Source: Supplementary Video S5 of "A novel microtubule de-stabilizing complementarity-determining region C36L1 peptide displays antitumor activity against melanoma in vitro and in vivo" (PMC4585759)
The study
The authors investigate how C36L1, a 17-amino-acid synthetic peptide taken from an antibody light-chain CDR1, acts on melanoma cells, using cultured mouse (B16F10-Nex2) and human (A2058) lines and mouse tumour models.

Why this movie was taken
It is part of the live imaging of the microtubule cytoskeleton. Melanoma cells (B16F10-Nex2 according to the methods; the movie itself does not name the line) were transduced with a baculovirus carrying a tubulin-red fluorescent protein fusion, so red reports tagged tubulin; not every cell need be labelled. Top row: cells with C36L1 (5 nmoles per 1,000 cells in the methods). Bottom row: different cells in 5% DMSO, used as a comparison control. Left column: transmitted light merged with red; right column: red channel alone. Time-lapse widefield fluorescence at 37 °C and 5% CO2; the methods give one image every 5 min for up to 8 h. No clock or scale bar is visible in the frames supplied, and the movie's exact duration is not stated.

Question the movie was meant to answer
What happens to tubulin fluorescence and cell shape over time under each treatment, and do the two treatments differ?

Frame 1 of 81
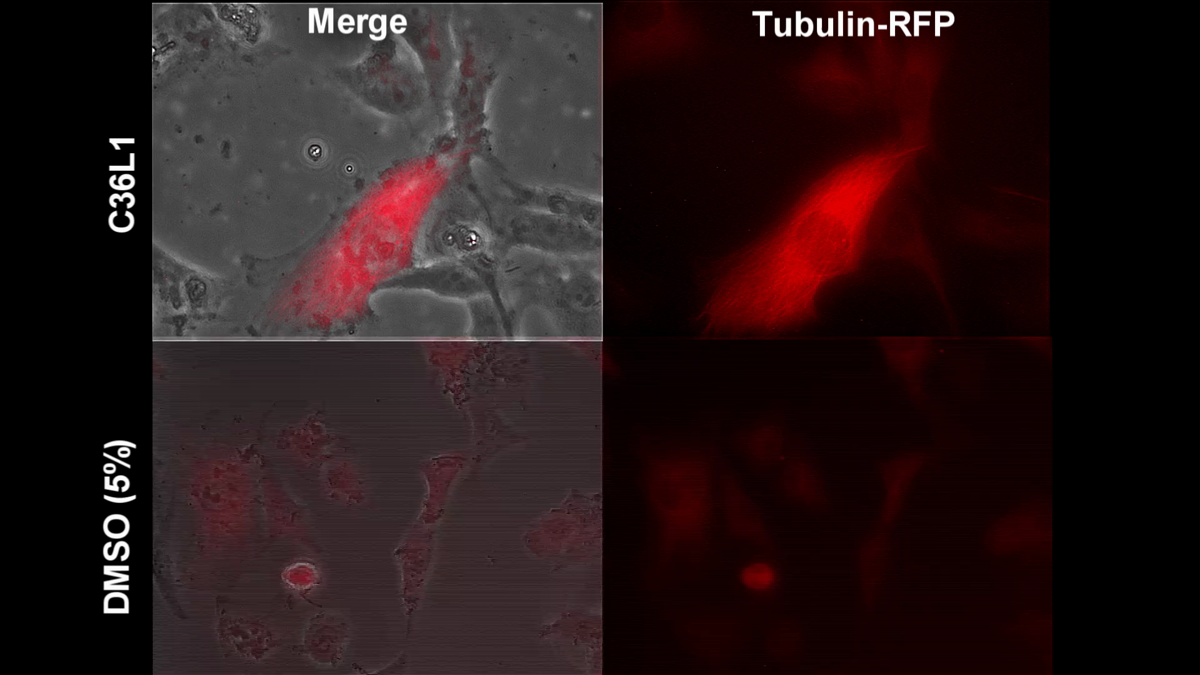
These adherent melanoma cells are shaped partly by microtubules, hollow polymers of α/β-tubulin that in cultured cells generally grow and shrink at their ends within minutes, exchanging subunits with a soluble pool. The array carries organelles, helps polarise a spread cell alongside actin and adhesions, and is rebuilt into a spindle at mitosis. Tubulin-RFP reports both polymer and free subunits, so fibre texture says more about assembly than brightness alone. The experiment asks whether C36L1 disturbs this balance, and with it cell shape, beyond any effect of 5% DMSO, itself a high solvent dose.

At the start, the strongly expressing peptide-treated cell holds an intact interphase array: fine filaments run along its long axis, curve around a tubulin-poor nucleus and fan into the broad, spread end. Tubulin is densest beside the nucleus toward the tapered end, probably where microtubules converge near the centrosome, though greater cell thickness would add signal. Its neighbours are spread too but carry little reporter.

The DMSO cells are mostly flat or spindle-shaped, with dim, diffuse signal in which interphase fibres cannot be resolved, so their polymer state is unknown. One compact, round, brighter cell is the exception: a faint bar of denser tubulin crosses it, which suggests a mitotic spindle, although loose attachment or early death is not excluded. Because expression differs so much, each cell is best compared with its own later state.

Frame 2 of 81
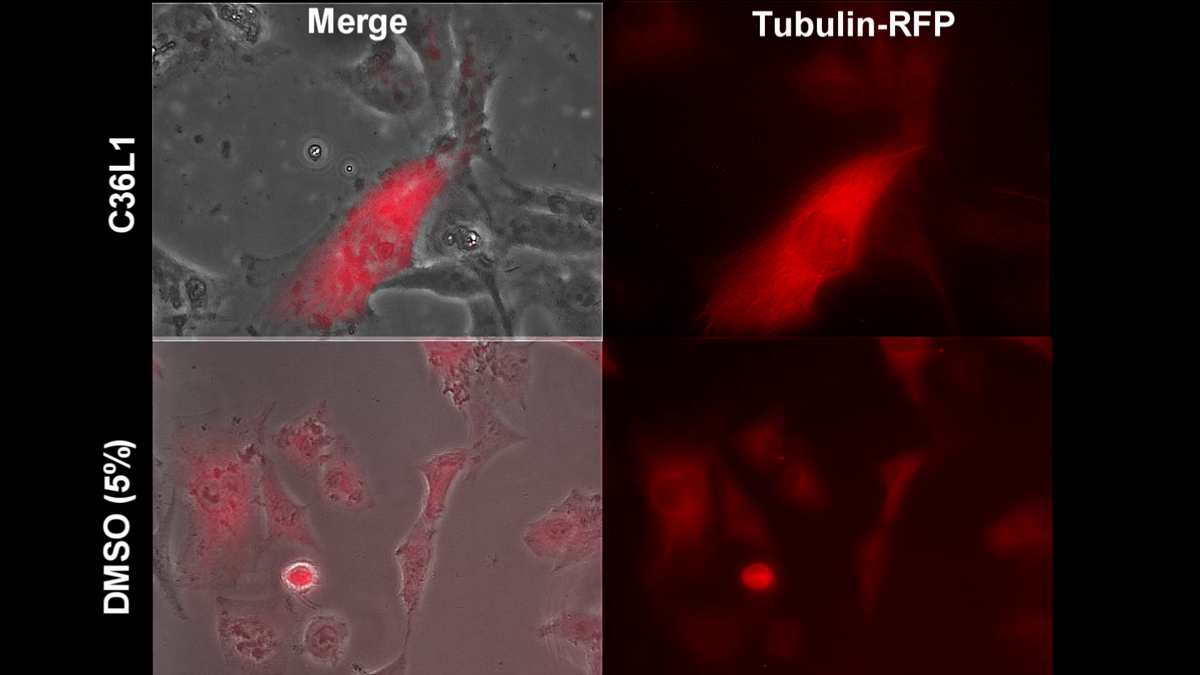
The DMSO cells have not visibly reorganised over this single interval, and the peptide-treated cells cannot be judged, because their panel still shows the same image. The long filaments, tubulin-poor nucleus and broad spread end are therefore the starting state again, and not evidence that C36L1 leaves the array intact.

The DMSO cells look about twice as bright, but their empty background and transmitted light brighten together, so this is a display change rather than new tubulin or assembly. The dimness I noted in these cells at the start was therefore partly imaging, and this frame is the better baseline for them.

It shows well-spread DMSO cells with thin processes, and the large cell beside the rounded one has tubulin surrounding a darker nucleus, as expected in interphase. Interphase fibres remain unresolved. The rounded cell now shows a distinct bar of dense tubulin across its middle with paler cytoplasm on either side. Thickness alone would brighten the whole cell, so a mitotic spindle is the best reading, though its stage cannot be told and detachment is still possible.

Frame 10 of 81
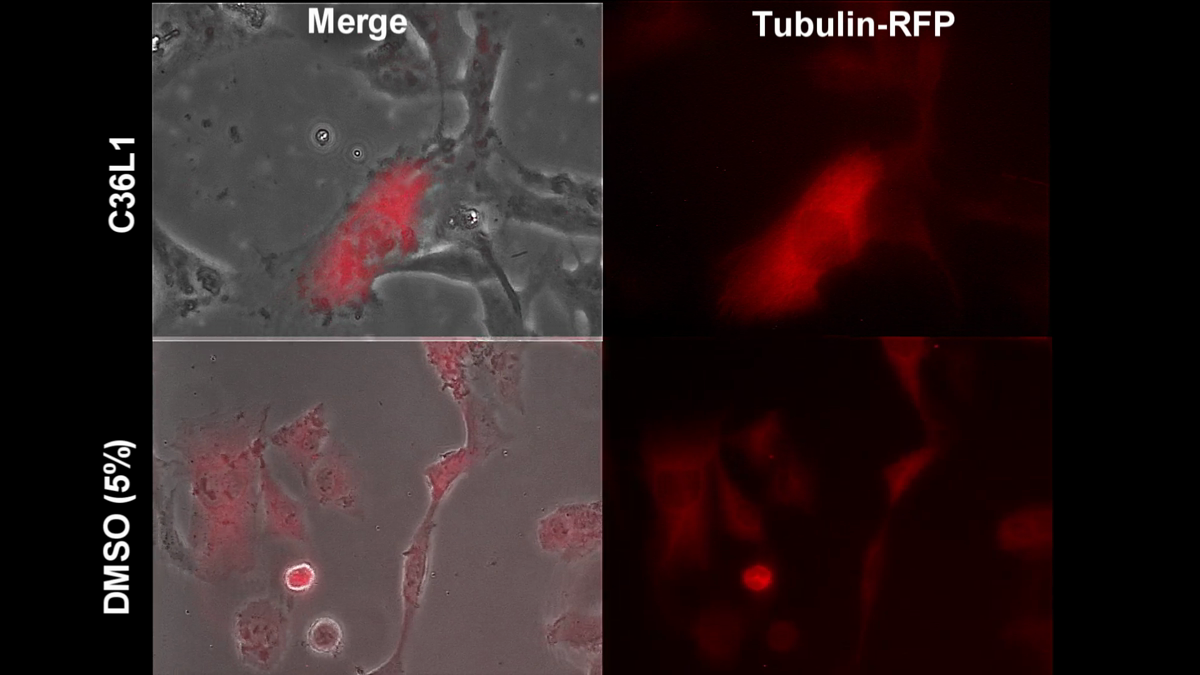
The strongly expressing peptide-treated cell pulls back its tapered end. Its tubulin withdraws from the neighbour there, and slightly from the broad end, shortening the labelled body by about a tenth; nearly all of this happens early in the interval. Fine filaments still surround the nucleus, so the array has not collapsed, but their contrast falls by about a third while debris on the substrate stays almost as sharp. Defocus alone is therefore a poor explanation. Net depolymerisation could blur the fibres, and so could a thicker cell that adds haze. Actomyosin contraction or weakened adhesion could also drag the array inward. Dimming is weak evidence of polymer loss, since the large DMSO cell dims as well, probably partly through bleaching. Weakly labelled neighbours narrow too, and gaps open between them.

The control is not static. A second DMSO cell, beside the bright round one, has drawn in and become round with a refractile edge, and a neighbour has become more compact, so retraction is not unique to C36L1. Rounding alone cannot separate mitosis from detachment or solvent stress, but the bright round cell keeps its bar of tubulin. The large DMSO cell stays spread, while the spindle-shaped cells remodel their processes but remain elongated.

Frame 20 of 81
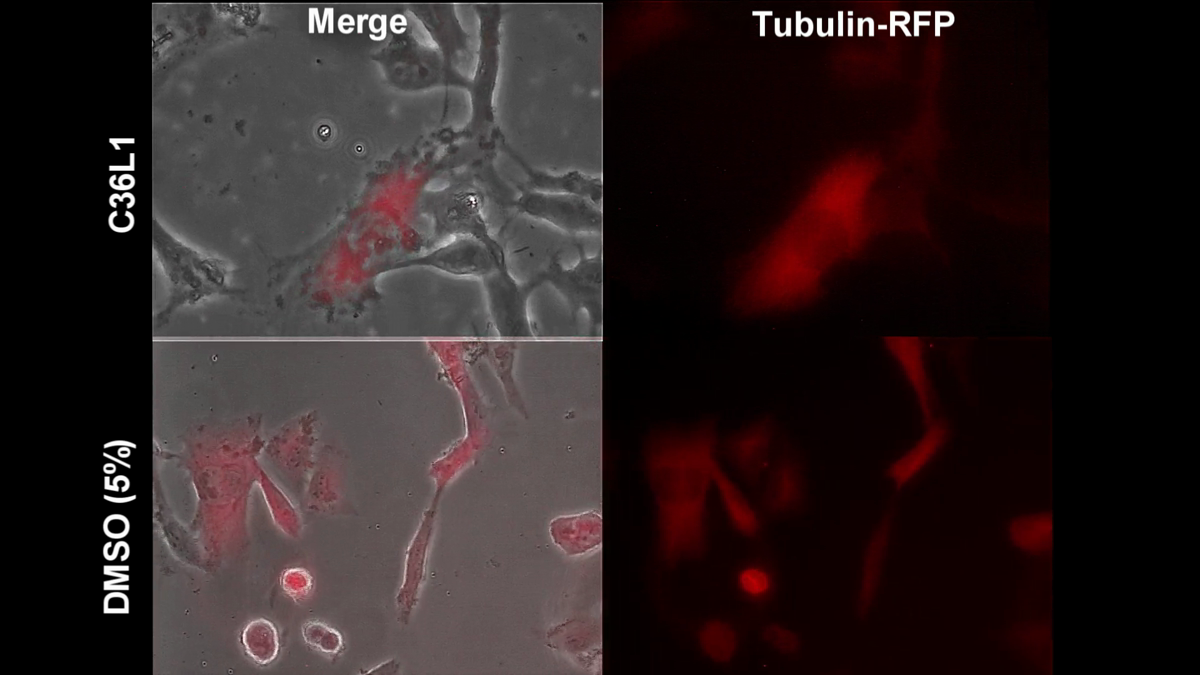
A small DMSO-treated cell has entered mitosis and begun to divide. After rounding, its diffuse tubulin condenses into a compact central body, as expected of a spindle. This stretches as the cell elongates, then fades as the cell pinches into two joined lobes. This is the sequence expected of anaphase and cytokinesis, so the cell can still assemble and rearrange microtubules in 5% DMSO, although the lobes have not separated. Its larger neighbour has now rounded too, perhaps to enter mitosis. The bright round cell keeps a spindle-like bar that turns but never elongates, so its mitosis may be stalled. Other DMSO cells narrow: the one beside the large spread cell becomes club-shaped, and a spindle-shaped cell withdraws its long lower process.

The strongly expressing peptide-treated cell changes length little; its retraction has nearly stalled. Its tubulin dims by about a quarter and its filaments blur into a smoother haze around the nucleus. Debris stays in focus, so microtubule loss or haze from a thicker cell is likelier than defocus; bleaching could explain the dimming but less easily the lost texture. Its weakly labelled neighbours stay attached but are contracting: one becomes teardrop-shaped with a refractile edge, and gaps widen between others.

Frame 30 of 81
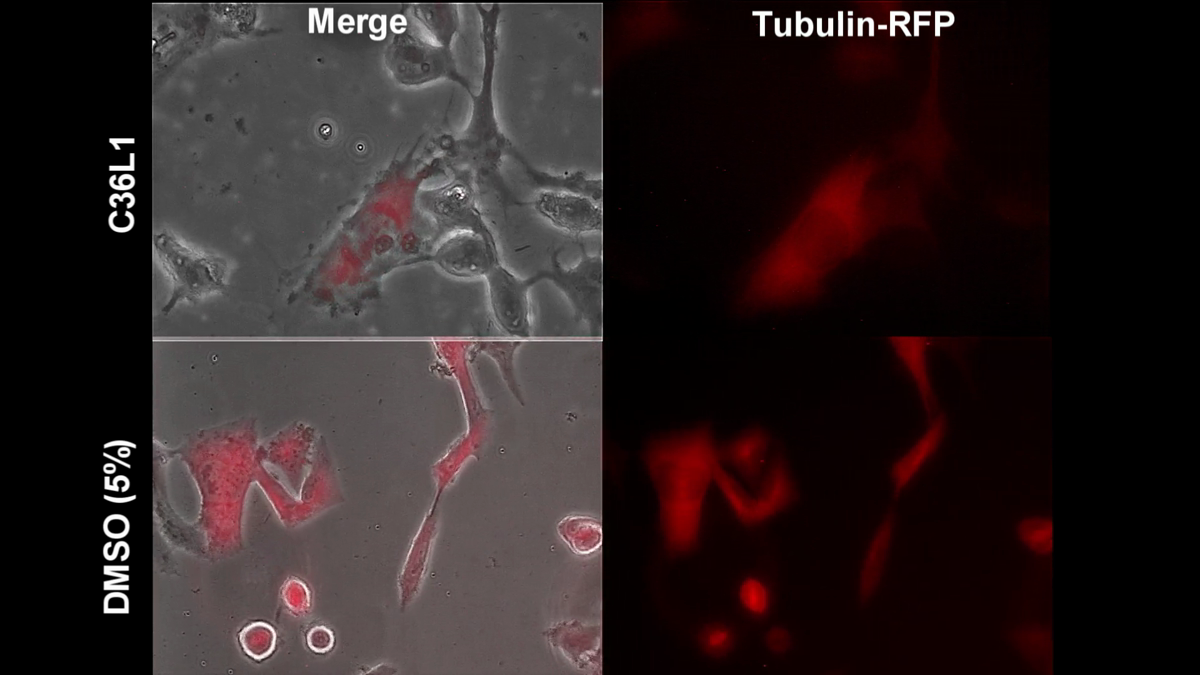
Cell division is failing in the DMSO control even though spindles form. The small two-lobed cell draws its lobes back together into one round cell, keeping about the same total tubulin, so the furrow has probably regressed and cytokinesis failed; overlapping daughters are a less likely alternative. Its larger neighbour then becomes perfectly round and refractile, and its diffuse tubulin condenses within one frame into a dense, spindle-shaped central body, which persists to this frame. Meanwhile, the club-shaped cell and a flat neighbour come to meet at a tubulin-containing bridge. The large cell narrows yet stays attached while its tubulin brightens. The bright round cell brightens too, while some others do not, so continued reporter production is plausible besides thickening.

Under C36L1, retraction advances in the weakly labelled cells around the strongly expressing one. Several draw their cytoplasm into thicker, rounder bodies linked by thin processes, while a separate star-shaped cell pulls in its margins. Increased contractility or weaker adhesion could do this, with or without microtubule loss; in other cells, depolymerising microtubules releases GEF-H1, which activates RhoA and contraction (PMC7399486). The expressing cell stays attached and dims only slightly more. Its tubulin is mostly a smooth haze around a clear nuclear outline, which again suggests that few fibres remain resolvable.

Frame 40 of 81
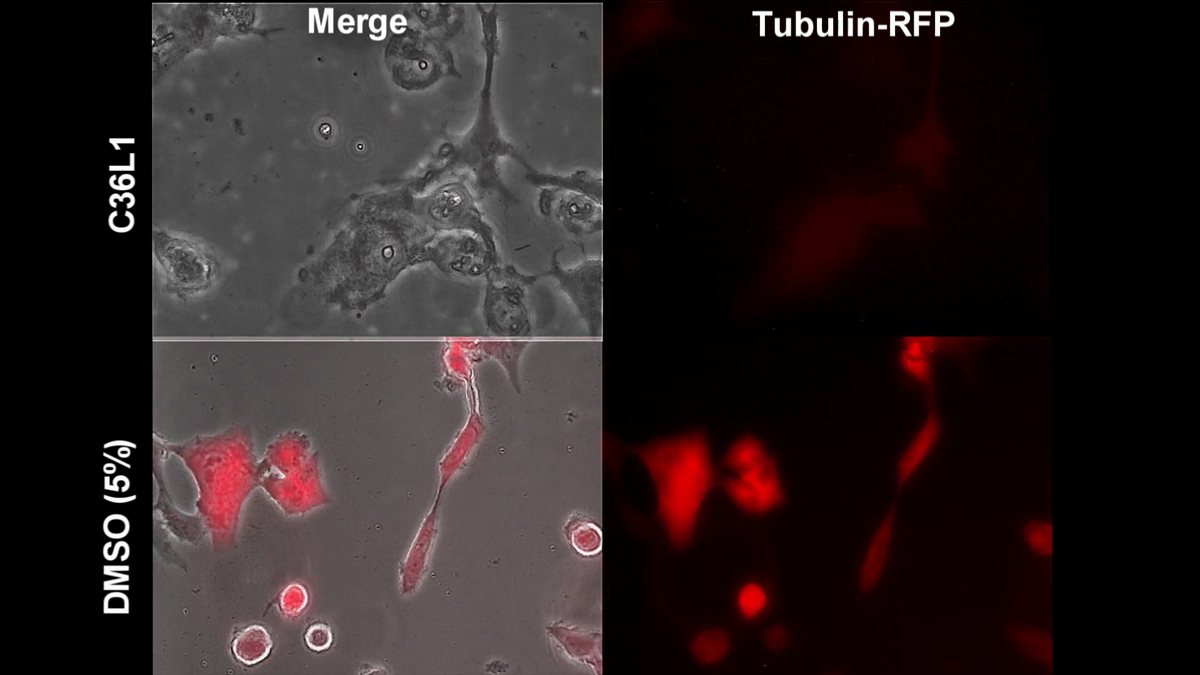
The strongly expressing peptide-treated cell has probably ruptured. It first contracted further, its labelled area falling by nearly a third while it kept most of its tubulin. Then, from one image to the next, 60 to 75% of the signal over its body vanished as the cell slumped into a flat, granular, pale mass around a distinct nucleus. Bleaching should be gradual, and both dim labelled neighbours keep their signal, so leakage of soluble tagged tubulin through a failed membrane fits best; any remaining microtubules probably fell apart too. Several unlabelled neighbours had already turned swollen and pale with exposed nuclei, some after blebbing, suggesting lytic death under C36L1. The separate star-shaped cell has so far only contracted into a rough, refractile body. Microtubule damage could be a cause or a consequence.

In DMSO, the large round mitotic cell also fails to divide. It cleaves abruptly into two lobes with a dense bar of tubulin across their junction, as expected of a central spindle, but the lobes soon merge into one larger body while the bar shrinks and fades. Furrow regression fits better than simple blebbing. The uppermost spindle-shaped cell rounds suddenly, then turns lumpy, leaving a thin process; mitosis or stress could do this. The club-shaped cell and its neighbour compact together, with patchy tubulin.

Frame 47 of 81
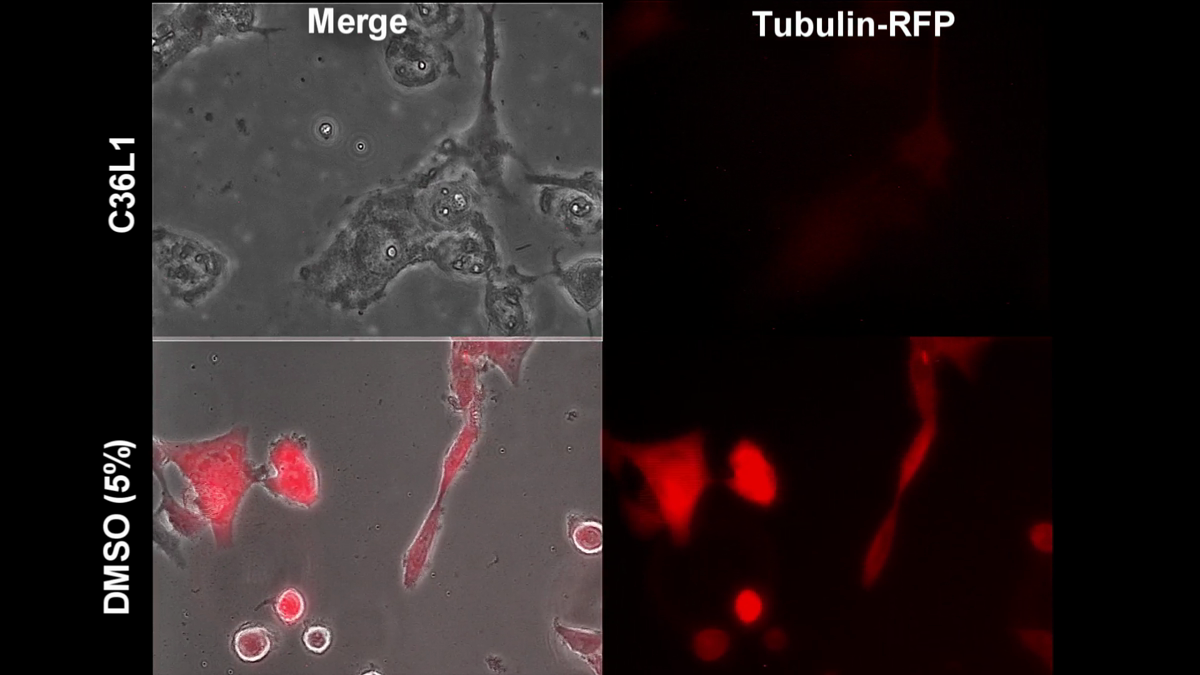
Death under C36L1 reaches more cells in this interval. The star-shaped cell, which had only contracted, swells into a flat, granular body with exposed internal structures. A dim labelled neighbour beside the ruptured cell loses its edge and roughly 40% of its tubulin signal while the dim branched cell above keeps its shape and nearly all of its own. This second labelled cell therefore probably lysed too, in the same sequence of contraction, paling and tubulin loss. The ruptured cell shows no recovery; after a further quick fall, its residual tubulin fades only slowly, consistent with loss of retained protein plus bleaching. On the far side, another neighbour begins to pull into a rounder body.

In DMSO, the uppermost cell that had rounded and turned lumpy spreads again, flattening and lengthening along its thin process until tubulin reaches the spindle-shaped neighbour. An intensely bright, compact tubulin spot appears in it, and a second tubulin-bearing cell gains signal beside it. Together with the earlier sudden rounding, this fits mitotic exit with a midbody between two daughters, though the separation itself lies at the edge of view. The compacting club-shaped cell pair keeps contracting, and its patchy tubulin merges into a dense mass, probably mainly from thickening. The large cell stays spread.

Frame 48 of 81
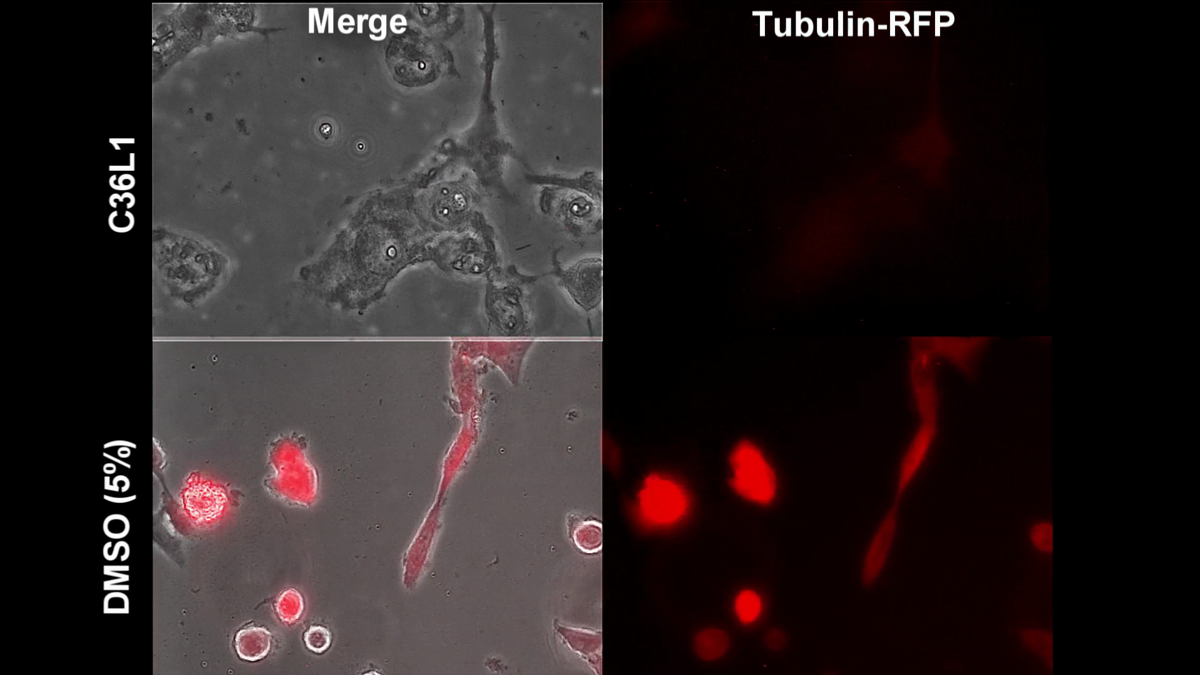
The large DMSO-treated cell, spread until now, collapses between two successive images. The previous frame already carries a faint overlay of the collapsed form on the spread one, a blend of two images rather than an intermediate shape. Its broad, angular body draws into a compact, lumpy ball, and its thin link to the dense cell mass beside it is lost. Such speed suggests that adhesions gave way while cortical actomyosin tension pulled the cell in, with the bubbly surface probably reflecting blebbing. That texture and abruptness fit stress or early apoptosis-like contraction better than orderly mitotic rounding, but mitosis is not excluded, and no spindle can be seen.

Its tubulin becomes intensely bright mainly because the protein now lies in a thicker, smaller body; this is not evidence of assembly, and signal saturation hides any microtubules. Retaining tubulin implies a membrane still largely intact, unlike the apparent leakage under C36L1. The spindle-shaped DMSO cells hold their form. The peptide-treated panel repeats the same image here, so it gives no information for this interval. Sudden collapse of shape is therefore not specific to C36L1; what separates the two outcomes so far is whether the tubulin stays inside.

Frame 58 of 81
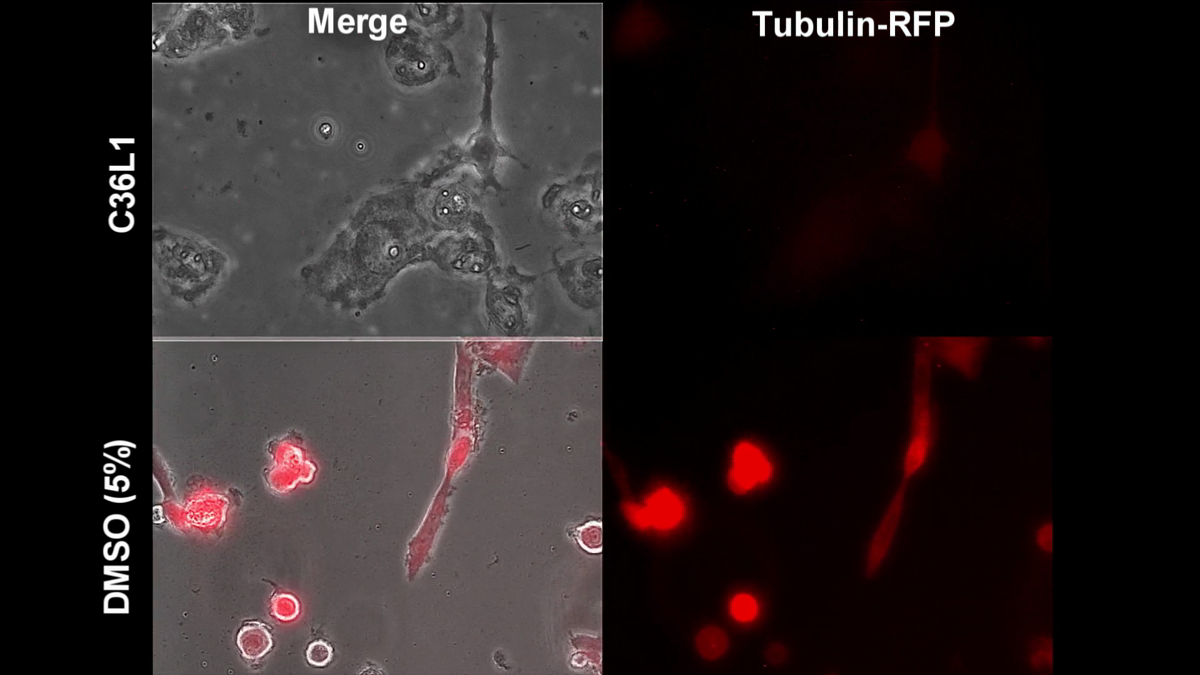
Under C36L1, the dim branched cell that had resisted is now retracting. Its broad body draws into a small, compact soma on thin processes, and the slightly brighter tubulin there probably reflects concentration rather than assembly. Retained tubulin suggests its membrane still holds. The neighbours on its far side fare worse: their link toward it disappears around mid-interval, and the lower one turns swollen and granular, like those that probably lysed earlier. Death is therefore still spreading, while the ruptured cells show no recovery.

In DMSO, the collapsed large cell stays compact but gains a persistent tubulin-filled lobe that meets a thin process beside it, perhaps partial re-extension or contact from a neighbour; a lasting bleb is possible. The dense cell pair develops a cleft, then three lobes, consistent with slow blebbing or partial separation; it does not resemble ordered division. The spindle-shaped cells stay attached, one bunching tubulin at its middle, without resolvable fibres. The control remains stressed, but its cells still keep their tubulin.

